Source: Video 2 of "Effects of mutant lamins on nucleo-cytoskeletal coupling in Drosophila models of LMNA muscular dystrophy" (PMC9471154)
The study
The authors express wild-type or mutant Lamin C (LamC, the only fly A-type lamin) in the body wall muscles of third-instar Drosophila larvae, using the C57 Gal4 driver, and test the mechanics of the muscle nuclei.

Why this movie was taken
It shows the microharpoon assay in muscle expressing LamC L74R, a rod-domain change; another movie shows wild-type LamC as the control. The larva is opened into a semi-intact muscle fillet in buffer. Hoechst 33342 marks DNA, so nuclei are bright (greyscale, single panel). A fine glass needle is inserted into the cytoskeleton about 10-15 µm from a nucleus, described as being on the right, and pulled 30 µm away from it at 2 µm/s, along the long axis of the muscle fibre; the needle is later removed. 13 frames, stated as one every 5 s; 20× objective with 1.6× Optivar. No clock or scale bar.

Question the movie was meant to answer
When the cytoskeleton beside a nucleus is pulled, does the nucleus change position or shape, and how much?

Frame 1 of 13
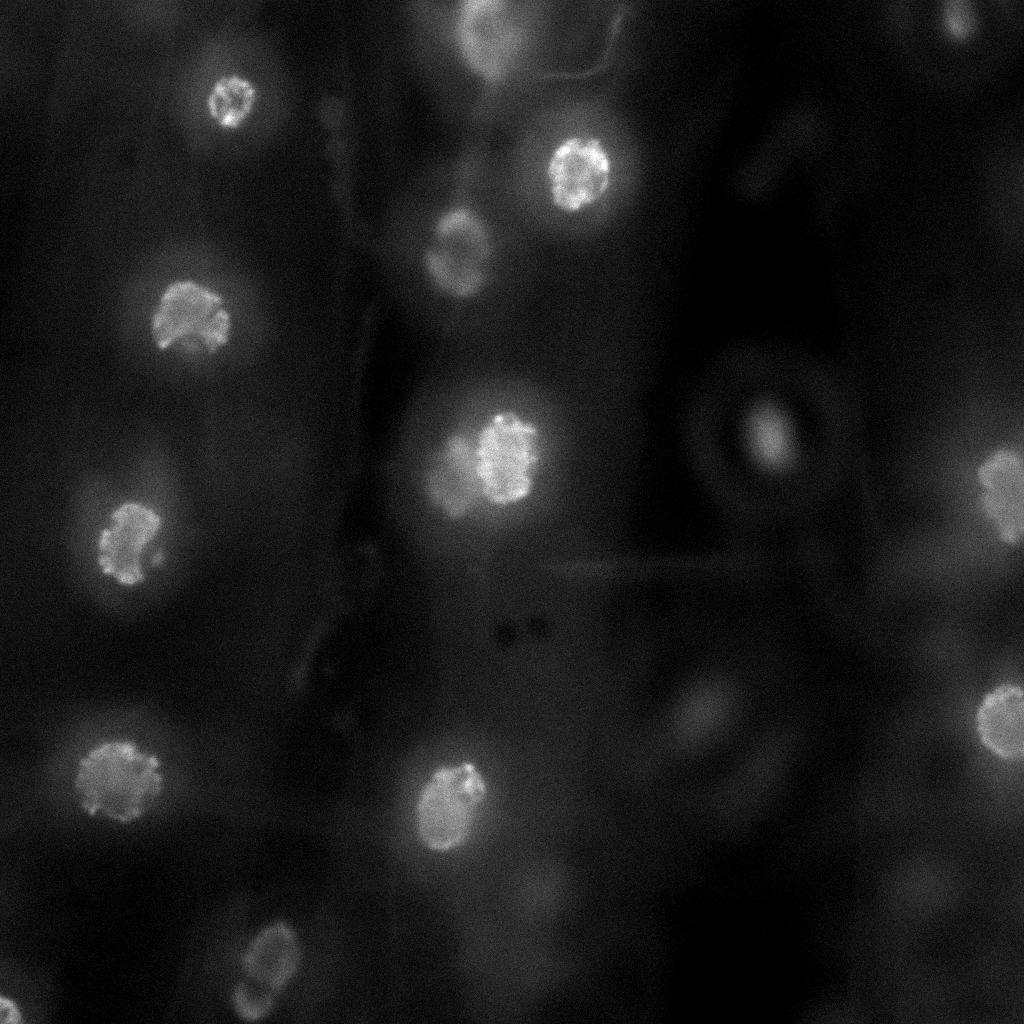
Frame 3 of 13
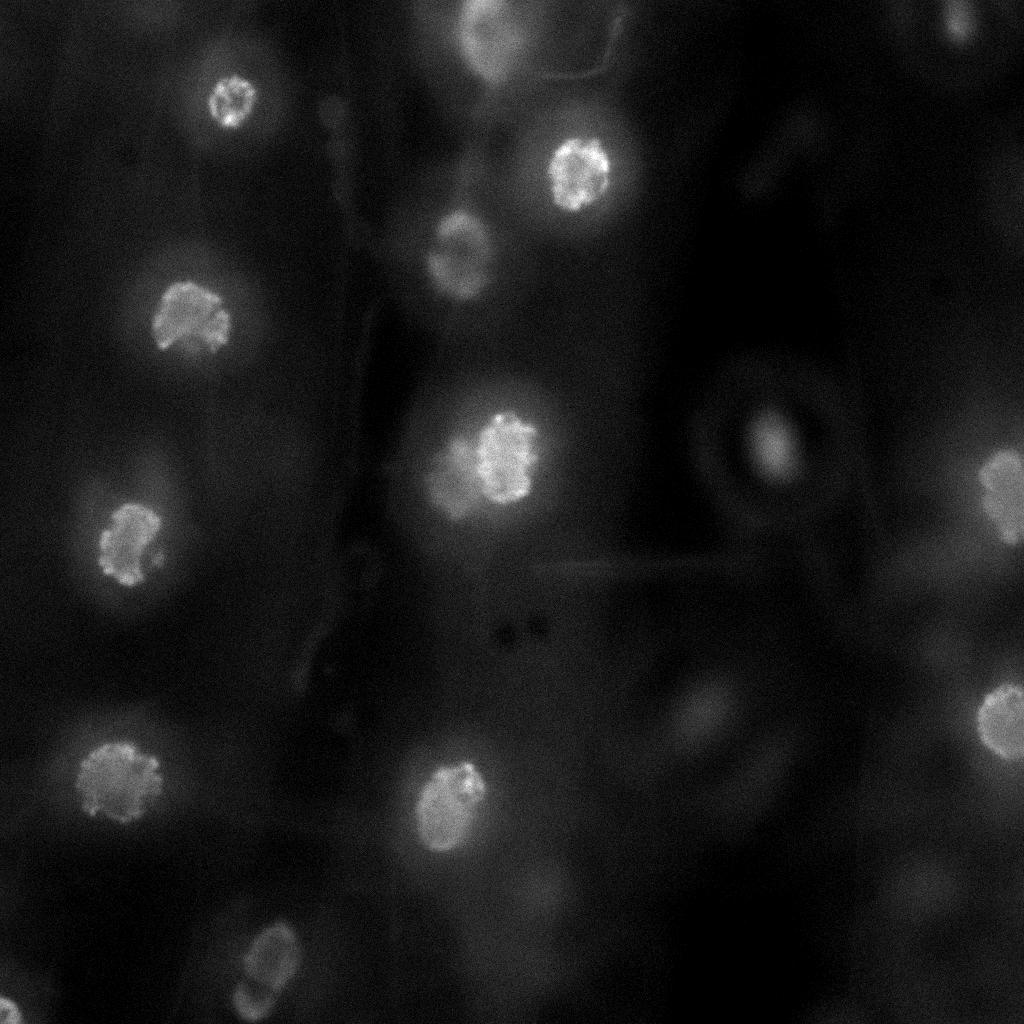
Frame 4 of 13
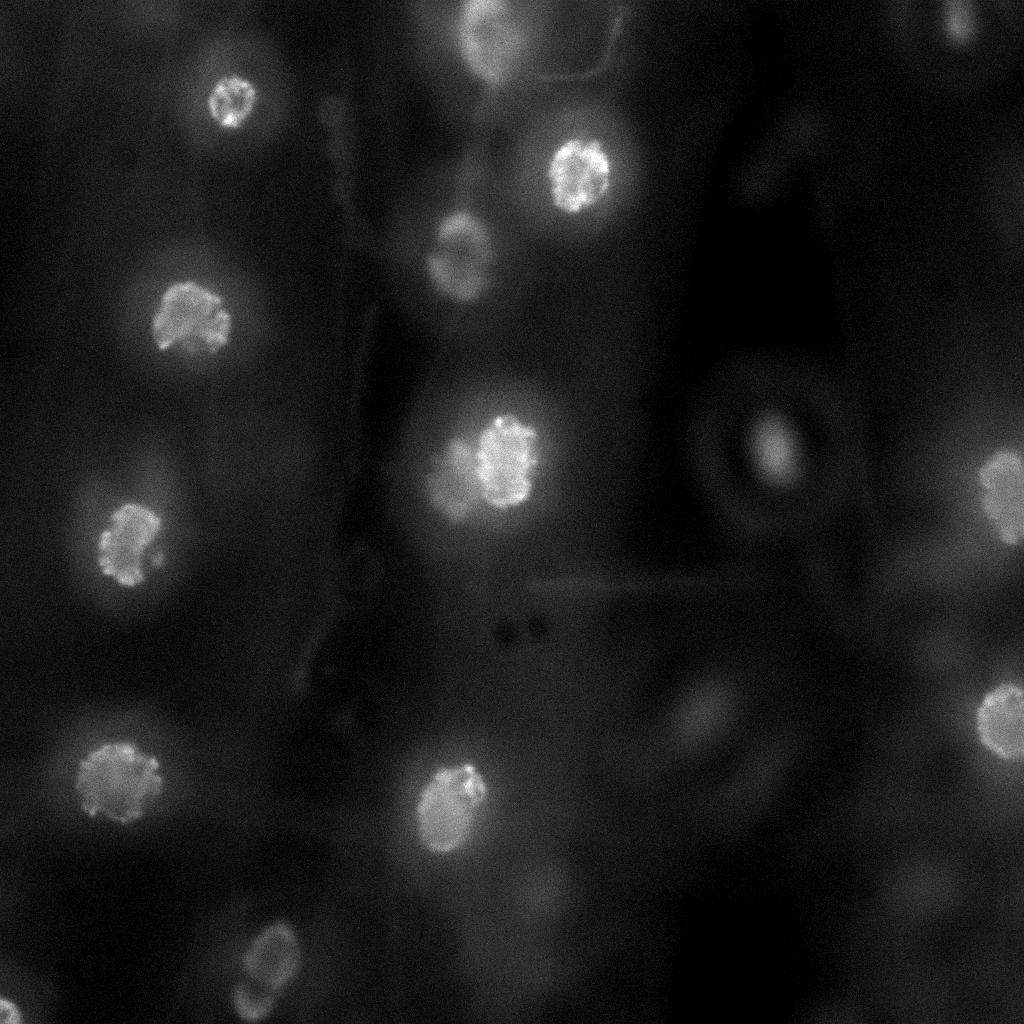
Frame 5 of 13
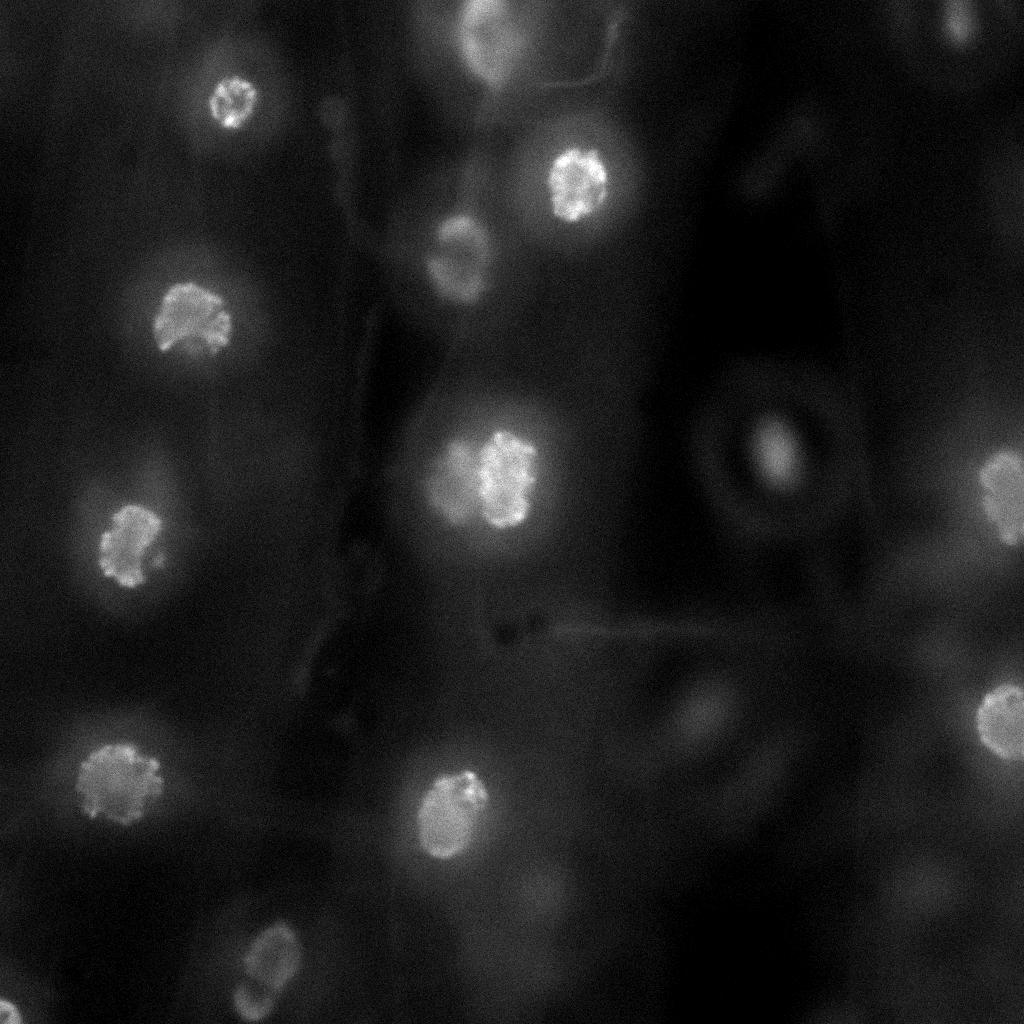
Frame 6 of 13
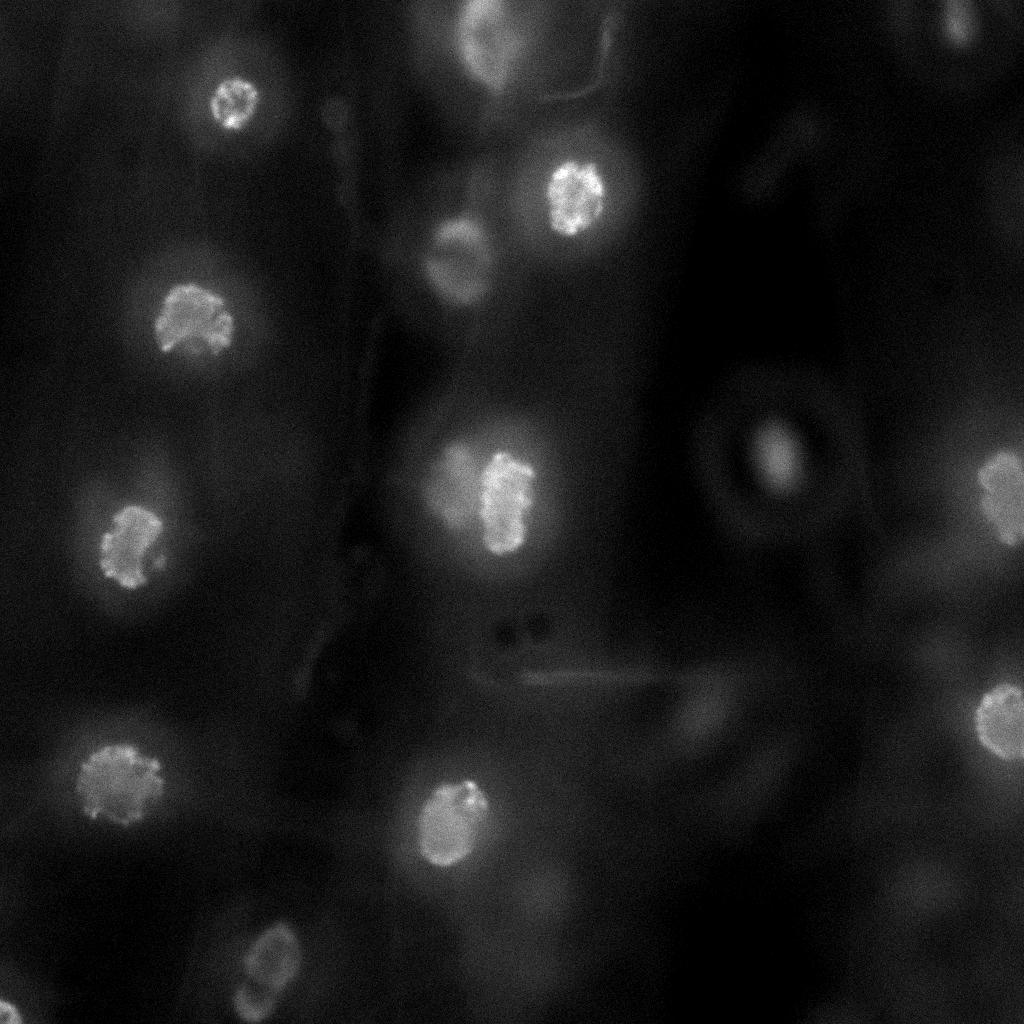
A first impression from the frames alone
Displacement travels better through the stretched side of the fibre than through the compressed side. The nucleus behind the target starts farther from the needle (about 4 nuclear lengths) than the nucleus ahead (about 2.5), and the needle then moves away from the first and toward the second. Yet by the hold the farther, trailing nucleus has moved about 60% as far as the target and the closer, leading one only about 40%. A simple isotropic elastic medium should move the nearer nucleus more. Inference: the myofibrils and cytoskeleton act like cables, carrying tension over long distances but buckling or shearing under compression. The notes reported a gradient without comparing these distances. A difference in depth or lateral offset, or a nearby muscle attachment ahead, could also explain it. Distances are rough readings from the contact sheets.

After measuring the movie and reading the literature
Nucleus behind the needle moves more than ahead
In one pulled fly muscle fibre, a nucleus 79 micrometres behind the needle followed it more than a nucleus 48 micrometres ahead, but a matching control fibre was symmetric, so uneven fibre ends or needle placement explain it at least as well as a fibre that passes on pulling better than pushing.

The cause cannot be tested in this movie: neither fibre end is visible, depth is unknown, and the fibre is pulled in one direction only. What can be tested is the displacement difference, and it is real in this one fibre.

A needle was pushed into a larval muscle fibre just ahead of one nucleus and dragged about 30 µm along it. At the hold the target has moved 51 px, a nucleus 394 px behind the needle 34 px, and a nucleus 239 px ahead 24 px; neighbouring-fibre nuclei drift 4-5 px. After release the three spring back 40, 26 and 19 px while the neighbours do not. Segmentation and affine fitting agree.

The first reader inferred that the fibre carries tension better than compression. Two results speak against that. First, the luciferase control is symmetric: recoil 11.7 px at 323 px behind and 11.3 px at 273 px ahead. Second, the nuclei themselves report strain. Here the trailing nucleus stretches by about 3% and the leading one shortens by about 2.5%, with four neighbours within 0.5%; the control gives +3.4% and -2.8%. Compression therefore seems to reach the leading nucleus. This strain test is not clean: the control's leading nucleus does not recover, and R564P nuclei give weak or inconsistent strains.

Across the five other movies opened, one (Koi RNAi) repeats the direction with a poorly tracked leading nucleus, one (R564P) is mixed, one (luciferase) is symmetric and two cannot be tested. In R564P the farthest of three leading nuclei recoils most, so image distance alone is a poor guide. Still, no testable movie shows the trailing side clearly worse, so a modest asymmetry is not excluded.

I favour unequal boundaries or needle placement (about 60%). An elastic fibre fixed about 75-80 µm ahead and 175-180 µm behind reproduces the recoil, but this uses as many parameters as data. The visible strip narrows ahead of the needle, and the leading nucleus lies beyond the in-focus needle while the trailing one is in line with it. Blur or another layer could produce the narrowing, and lateral offset does not explain Koi RNAi. Tension-compression asymmetry is about 17%.

The source paper scores only the harpooned nucleus, and its supplement has no other harpoon data. Tension travelling farther than compression in buckling fibre networks is established theory. No local-pull report in muscle was found, though the earlier harpoon paper tried was unavailable. A reversed pull with both ends in view would decide.

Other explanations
A. Tension carried farther than compression (cable-like, buckling), about 17%. For: in this movie and Koi RNAi the farther trailing nucleus moves more, in the luciferase control it moves equally, and no testable movie shows the trailing side clearly worse; known in fibre-network theory. Against: mirror strains in this movie (+3.0, -2.5%) and in the luciferase control (+3.4, -2.8%); control displacement symmetric. Not clean: in the control L1 does not recover (-5% at frame 13), R564P T1 shows no stretch (-0.2 to -1.2%), L2 no consistent strain, L1 fit unstable.
B. Different depth or mechanical layer, about 12%. For: B, F and other overlapping nuclei do not recoil. Against: A and E are both sharp and share the same time course.
C. Needle cuts or slips, softening material ahead, about 8%. For: needle moves 140 px, target 51, with incomplete return. Against: large recoil on both sides.
D. Tracking or drift, about 3%: three methods agree and drift is half the difference.

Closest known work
Nearest opened for the idea: PMC10131159 (opened), theory stating that a network of buckling fibres propagates tension more than compression. Same: the proposed mechanism. Differs: no muscle, no needle, no nuclei.
Nearest opened for the assay: PMC9471154 (opened; source). Same movie; target nucleus only.
PMC5431221 (opened): desmin-mutant muscle mechanics; no local pull with neighbouring nuclei in the passages read.
PMC12973349 and PMC3325979 (abstracts only): gels that soften in compression; model of prestressed stress fibres.
PMC3143636 (earlier harpoon paper, from memory): not in the open collection.
Left as new: only a two-sided displacement and strain reading from neighbouring nuclei in a pulled fly muscle fibre, in one fibre here and not consistent across fibres.

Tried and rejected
Fibre-edge tracking for narrowing behind and bulging ahead: fits jumped between edges, unusable. Blind peak tracking: false matches on needle and overlapping nuclei. T2 in Video 4 (match 0.73) not used; L1 strain in Video 4 unstable between windows (-2.4 vs -12.8%). Segmentation in Video 6 merged the leading nucleus with others. A bounding-box strain estimate was replaced by the affine fit, which agrees.

